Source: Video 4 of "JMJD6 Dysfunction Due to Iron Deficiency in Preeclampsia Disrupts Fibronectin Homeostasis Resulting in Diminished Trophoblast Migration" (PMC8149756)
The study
The authors culture human placental mesenchymal cells (pMSCs), let them deposit extracellular matrix, remove the cells, and grow HTR-8/SVneo cells, an extravillous trophoblast line, on that matrix. They ask how the source or treatment of the matrix-producing cells affects trophoblast migration.

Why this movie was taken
It is one of six scratch-wound movies, apparently three pairs (term control or preeclamptic matrix; vehicle or minoxidil; vehicle or Hinokitiol). File order suggests matrix from term control pMSCs treated with minoxidil, a lysyl hydroxylase inhibitor, before cell removal; no label in the frames confirms this. A confluent HTR-8/SVneo monolayer was scratched with a pipette tip. Single greyscale panel, no fluorescent marker described; 75 frames, one every 15 min, printed clock 0 to 18 h 30 min. Scale not given.

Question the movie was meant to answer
How do HTR-8/SVneo cells move into a scratch on this matrix, and how does the open area change over time?

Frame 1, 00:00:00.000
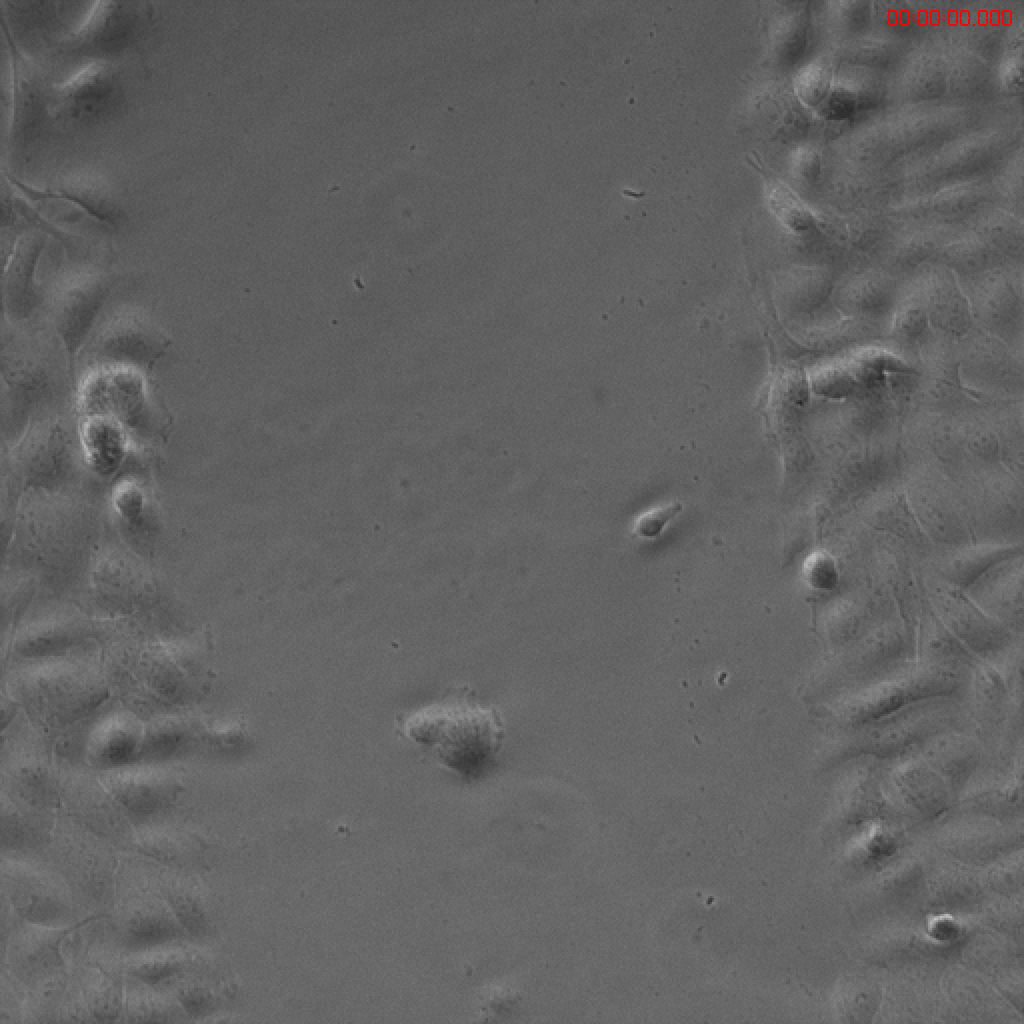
HTR-8/SVneo cells model extravillous trophoblasts, the placental cells that leave the villi, invade the decidua and help remodel the mother's spiral arteries. Here they stand on matrix left by placental mesenchymal cells, probably from term controls treated with minoxidil. Lysyl hydroxylase modifies collagen lysines that later form stable cross-links, so inhibiting it could change how the matrix bears load and presents fibronectin and collagen to integrins. The trophoblasts' migration is the readout. In scratched sheets generally, edge cells lose contact on one side, polarise, push out actin-driven lamellipodia through Rac and Arp2/3, grip through integrins and pull with myosin, while followers move up behind; division may add cells too.

At time zero the system is freshly wounded and hardly mobilised. Two facing sheets of closely packed, flattened cells border a bare strip about 60% of the field wide. Most margin cells show no broad lamellipodia, though one spindle-shaped cell already extends thin processes. Bright, rounded cells and clumps along both margins are probably damaged or partly detached by the tip, though some could be mitotic. A small tailed cell and a ragged clump lie isolated in the gap, survivors or debris. Whether the scratch also stripped the matrix cannot be seen, and this matters, because migrating cells would then meet altered substrate.

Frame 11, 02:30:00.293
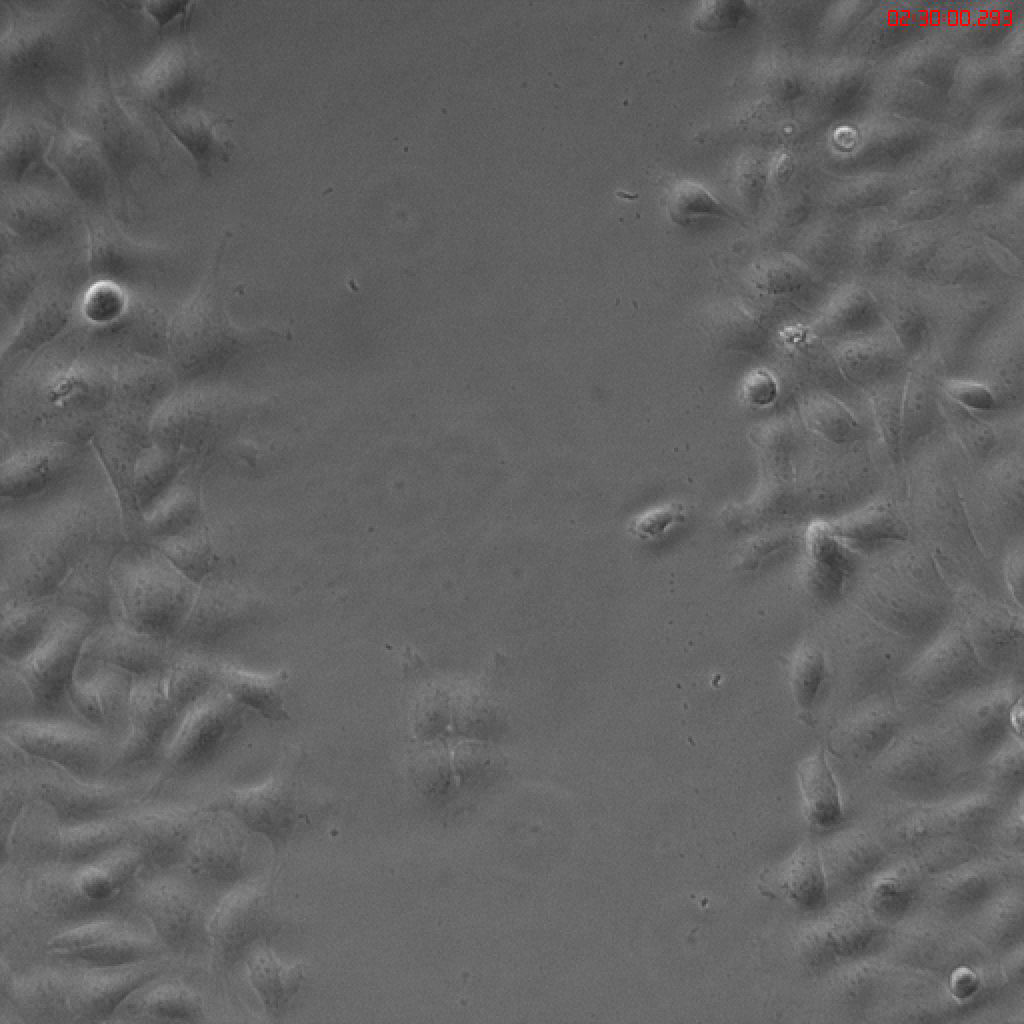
Both sheets have begun to close the wound, narrowing the bare strip from about 60% to just under half of the field. The left edge advances further, and margin cells on both sides now send broad, thin fronts or pointed processes into the gap, consistent with polarised, actin-driven protrusion. The edges stay irregular but mostly connected, with followers close behind. One right-margin cell stretched a long, fan-tipped process into the gap over the first two hours, but it is no longer evident, so protrusion need not become lasting advance.

The isolated clump, which I called survivors or debris, is living: it flattened within the first hour and is now a spread group of about four cells. The scratched floor therefore still supports adhesion, though this does not prove its matrix is intact. The small tailed cell barely moved.

Much of the left-margin clump also respread, leaving a granular remnant. Behind that edge, two rounded cells became pairs, probably by mitosis; division may add cells, but this early spreading and migration probably dominate closure.

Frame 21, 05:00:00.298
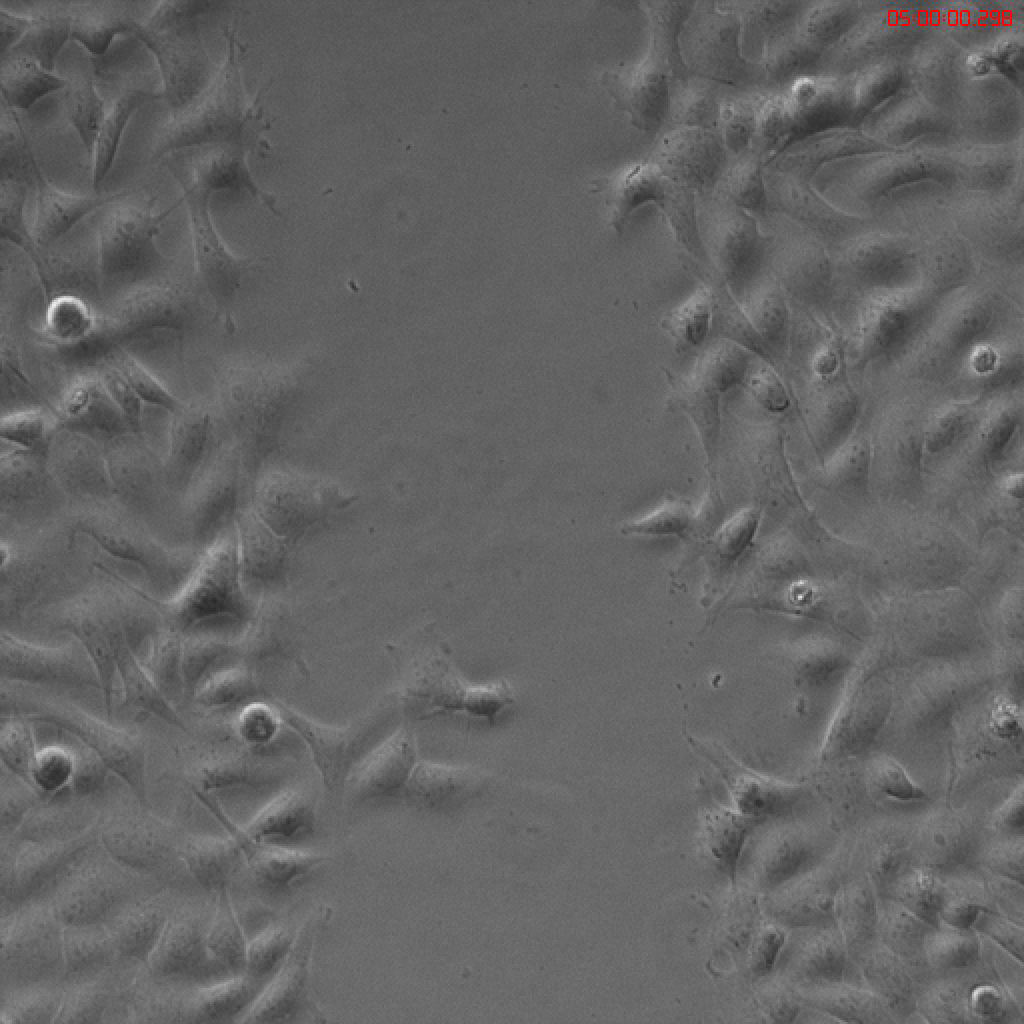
The sheets keep closing the wound, leaving roughly 35–40% of the field bare. The right margin now gains at least as much ground as the left, so the earlier left-side lead did not persist. Margin cells extend broad fronts or pointed processes, while cells behind stretch and spread but remain largely connected. Probably actin-driven protrusion and myosin-dependent pulling at the front draw followers forward through cell–cell contacts.

The living island now gives the left sheet a bridgehead. A left-margin cell reaches out, an island cell shifts toward it, and the two groups appear to make contact. Meanwhile, an upper island cell rounds, becomes two and respreads, almost certainly by mitosis, so proliferation directly covers a little of the wound. Cells behind the left edge also divide. The small tailed cell stays nearly fixed until the right margin reaches it. One rounded right-margin cell flattens without visible division, favouring recovery of adhesion.

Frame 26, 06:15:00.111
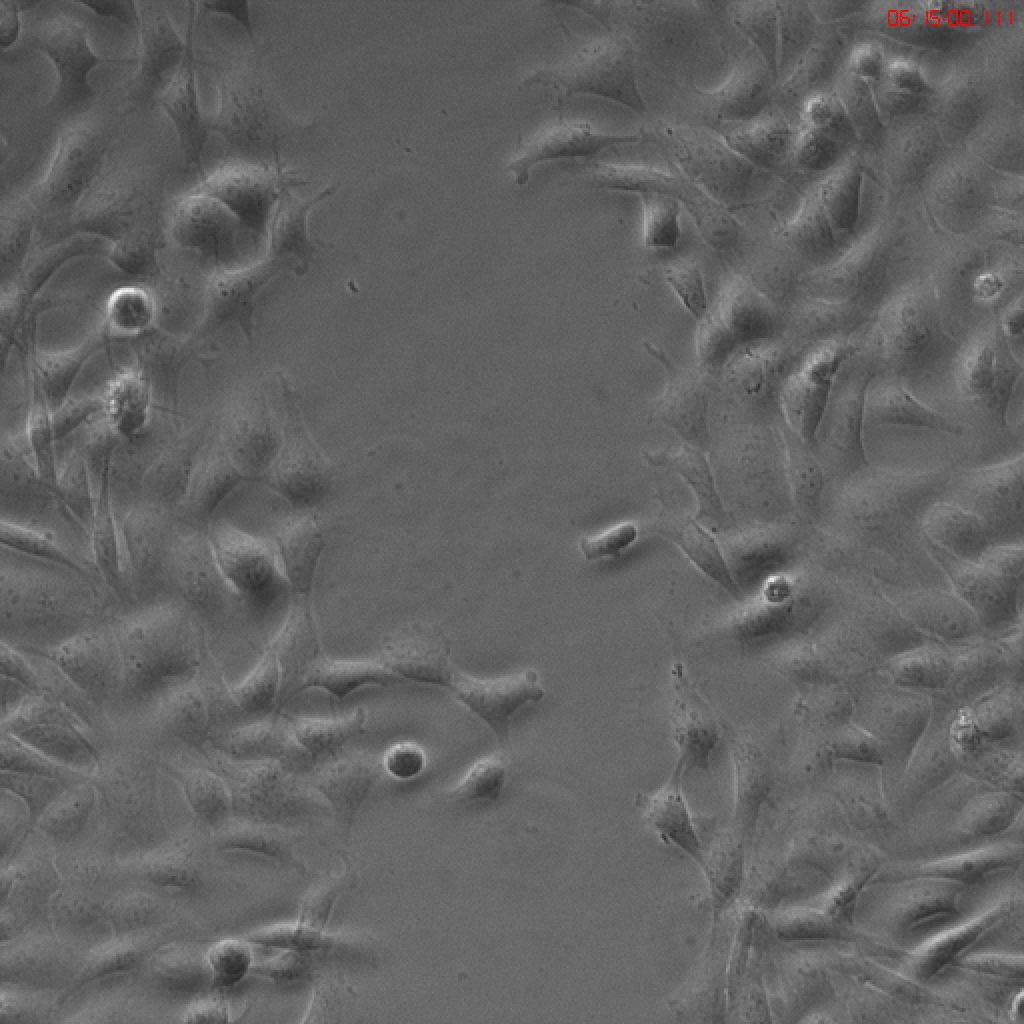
The sheets are still closing the wound, leaving roughly 30% of the field bare, but the front is uneven. An upper right-margin cell leads, pulling out into an elongated body with neighbours strung behind it, as if traction at the tip passes back through cell contacts. Contact can also be brief: the small tailed cell that survived in the gap, and that the right margin had reached, comes free again, shortens and shifts further into the gap. Probably its hold on the margin cells let go while its front kept pulling, though the neighbours may also have drawn back.

The upper island cells stretch into a continuous bridge with the left sheet, while the lower pair separates. One of these rounds up, perhaps entering mitosis, though loss of adhesion is possible.

Division continues in both sheets. The round left-margin cell near the island becomes two and respreads within about an hour, and right-sheet cells also divide. Another left-sheet cell stays round and undivided throughout, suggesting slow mitosis or weak attachment; below it, one turns bleb-covered, either finishing division or dying.

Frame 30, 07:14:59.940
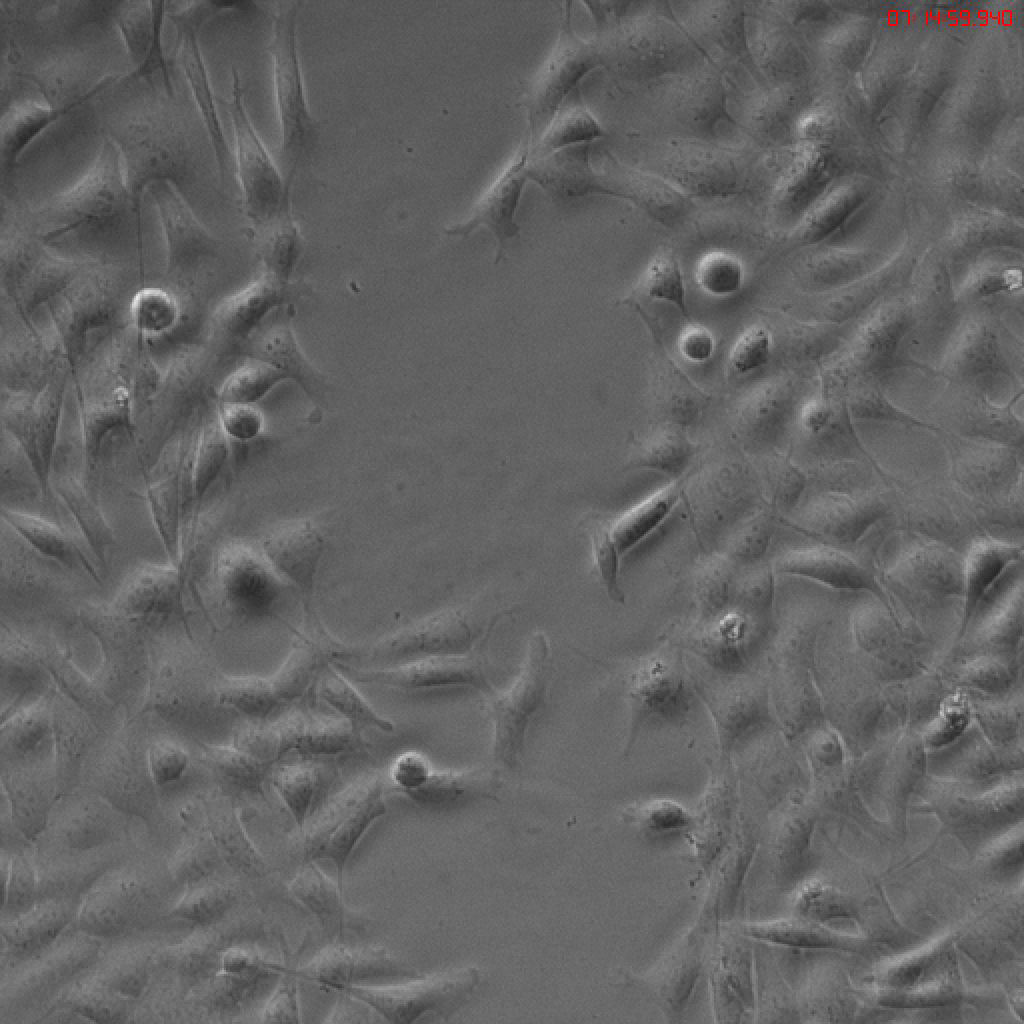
The trophoblasts close the wound at an undiminished pace, taking the bare area from about 30% to about 24% of the field in an hour, although one stretch of the left front gives ground. The upper right leader pushes farther into the gap on a forked front, with neighbours still attached, and the lower margins advance too. Opposite the leader, left-edge cells lie lengthwise along the wound; below them a margin cell retracts and rounds up within about half an hour, and the edge there falls back. It may be entering mitosis or may have lost traction.

The small tailed cell's renewed isolation was brief: a right-margin cell stretches out to meet it, and the two now sit together. The lower island pair also regains contact, and a left-sheet cell reaches them.

Two right-sheet cells round up and become pairs, one at the margin, almost certainly mitoses; another has just rounded. The blebbing left-sheet cell largely flattens, leaving a bright granule, which favours late division over death. The round left-sheet and island cells remain undivided, making delayed mitosis or poor adhesion more plausible than ordinary division.

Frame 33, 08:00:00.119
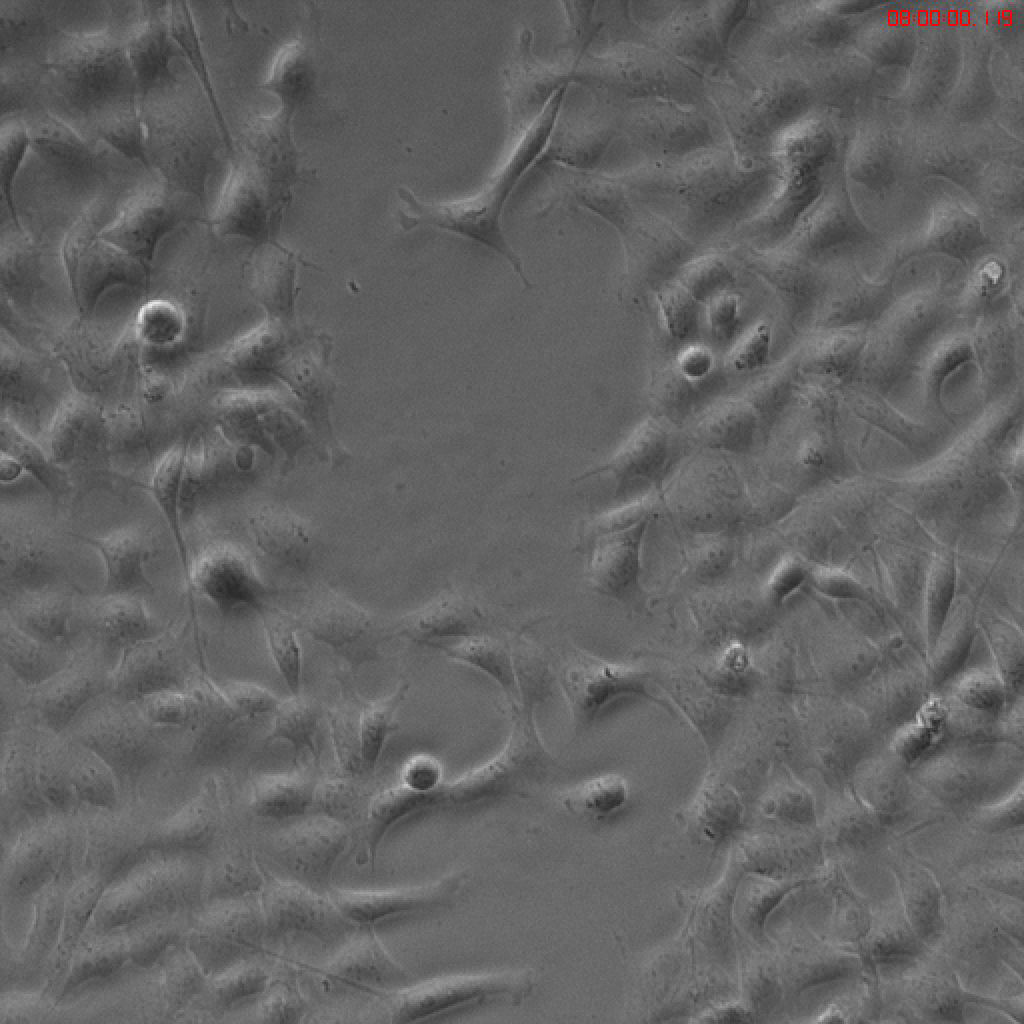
The wound is now close to bridged at the level of the island, where the right sheet meets the island's advance, leaving roughly 20% of the field bare. A right-margin cell reaches toward the island until their processes nearly touch, while a smaller cell below it leaves the margin and shortens in the gap, probably after its rear released. Near the lower end, left-margin cells also extend long processes. The upper right leader keeps pushing its forked front forward but stays tethered by a long, narrow rear, so tip traction is outpacing its followers.

The left-margin cell that retracted and rounded was in mitosis, not losing traction: it splits within 15 minutes, then respreads and refills the edge within the next half hour. Division thus costs ground only briefly. Two right-sheet cells also divide, one rounding, splitting and respreading within 45 minutes. Against that pace, the still-round left-sheet and island cells look increasingly like arrested mitosis or failed adhesion.

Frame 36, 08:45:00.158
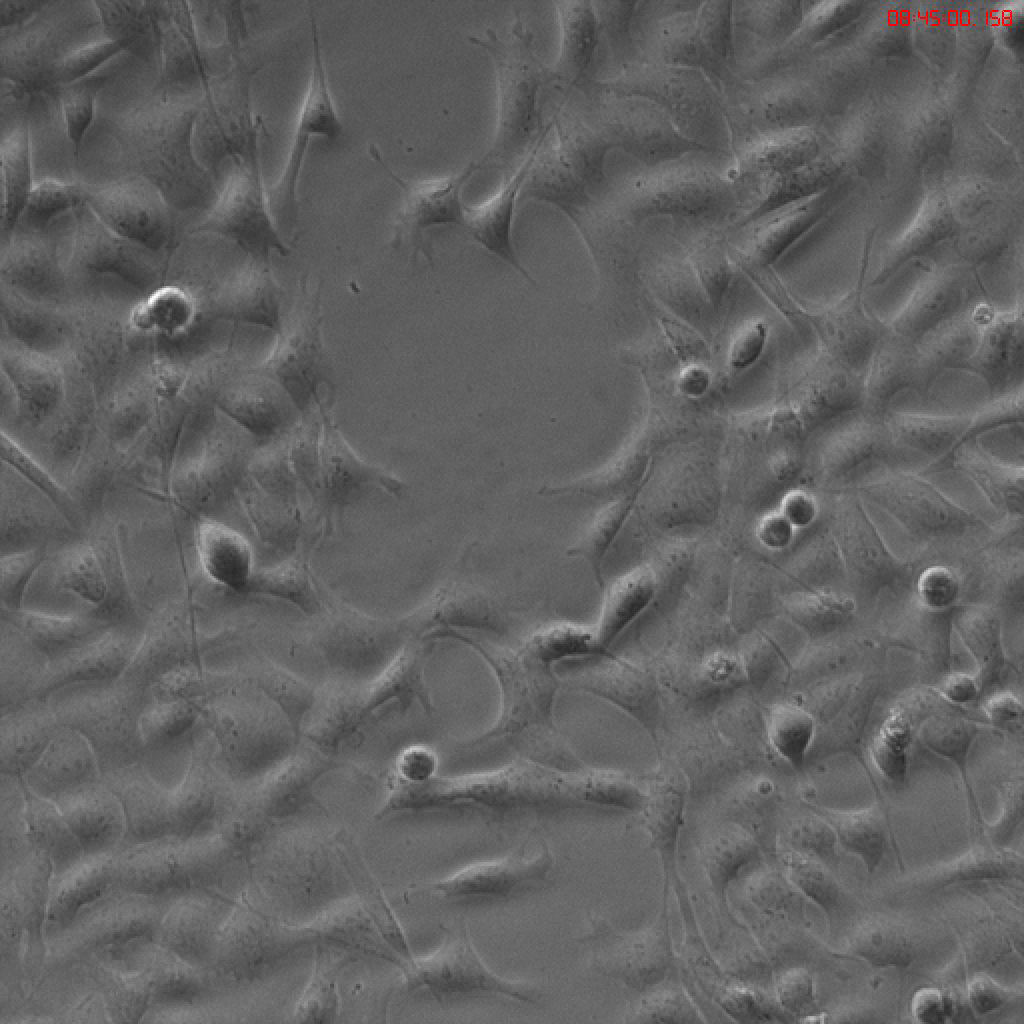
The two sheets have now joined across the wound at the island, splitting the open space into an upper gap, a lower pocket and small enclosed holes; roughly 15–17% of the field remains bare. The small cell that left the right margin was isolated only briefly: within 15 minutes it stretches toward an island cell, then both align into a taut-looking bridge that meets an advancing right-margin cell. Contact probably redirects protrusion and lets tension pass between the sheets.

Below the bridge, a left-margin spindle cell detaches into the pocket; another cell stretches along the upper left edge. The upper right leader gains little ground, and two cell bodies now show at its tip, so what I called one leader may have been two cells or a follower catching up.

Right-sheet divisions continue: one flattened cell rounds and splits within 45 minutes, another pair forms and begins respreading. The round left-sheet cell gains a bleb or fragment, possibly signalling death or abnormal division, while the round island cell is unchanged.

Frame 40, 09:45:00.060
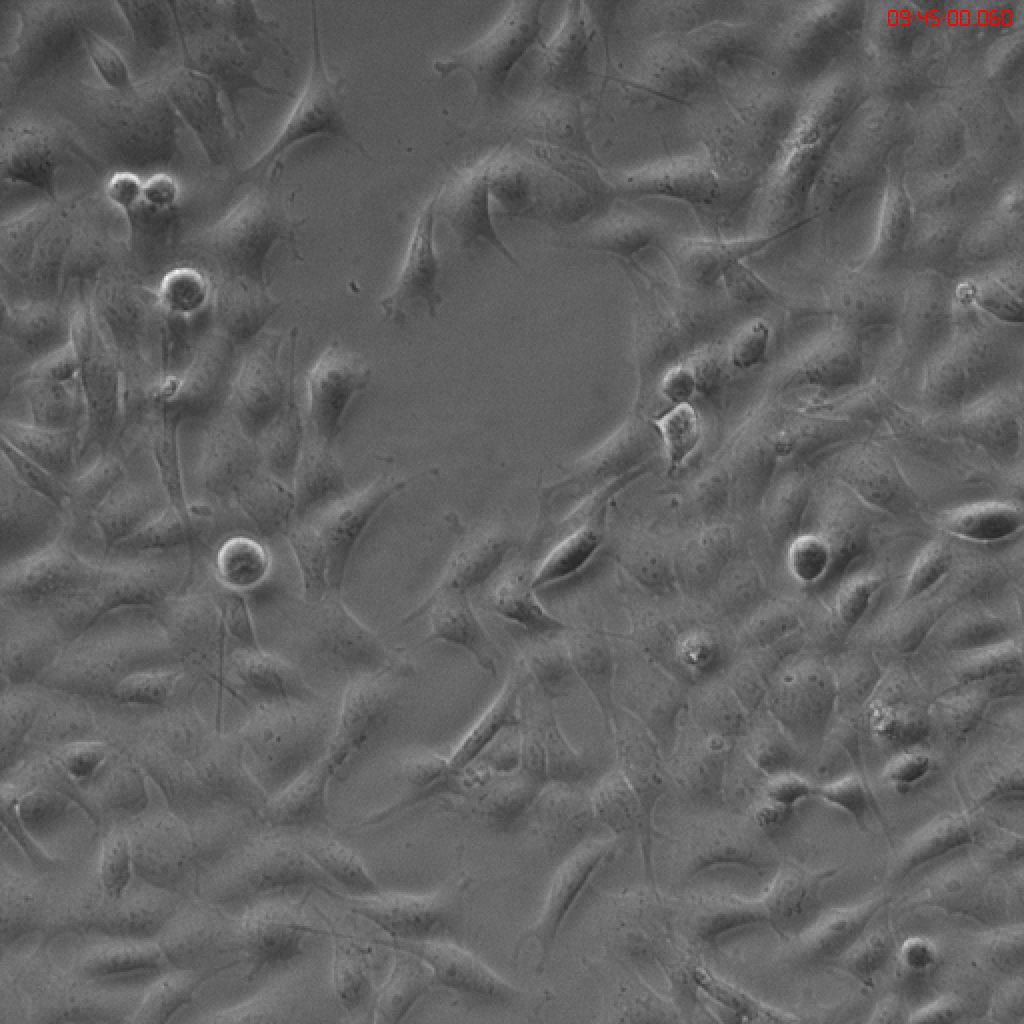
The trophoblasts keep filling the wound, but more slowly now that the sheets have joined, leaving roughly 13–15% of the field bare, mostly in the upper gap. Behind the upper right leader, the narrow tether gives way to a broader group as followers catch up, and the leader turns down into the gap. The taut bridge below remodels into obliquely aligned cells, and the detached spindle cell turns, lengthens and reaches the right margin.

Division remains frequent. One elongated right-sheet cell rounds, splits, and its daughters pull apart on a thin strand, probably the cytokinetic bridge, within 45 minutes. An upper left cell also rounds and splits. The left-margin teardrop cell draws in and rounds, probably entering mitosis.

The island cell I suspected of arrest becomes two-lobed after nearly three hours round, then blebs and shrinks within half an hour to a granular patch beside its neighbours. No pair of spreading daughters can be followed from it, so fragmentation, perhaps after a failed mitosis, fits at least as well as delayed division. The left-sheet round cell loses its obvious bleb but stays undivided, weakening the case for death. A right-margin cell erupts in blebs, then becomes compact and angular, probably apoptosis, though recovery remains possible.

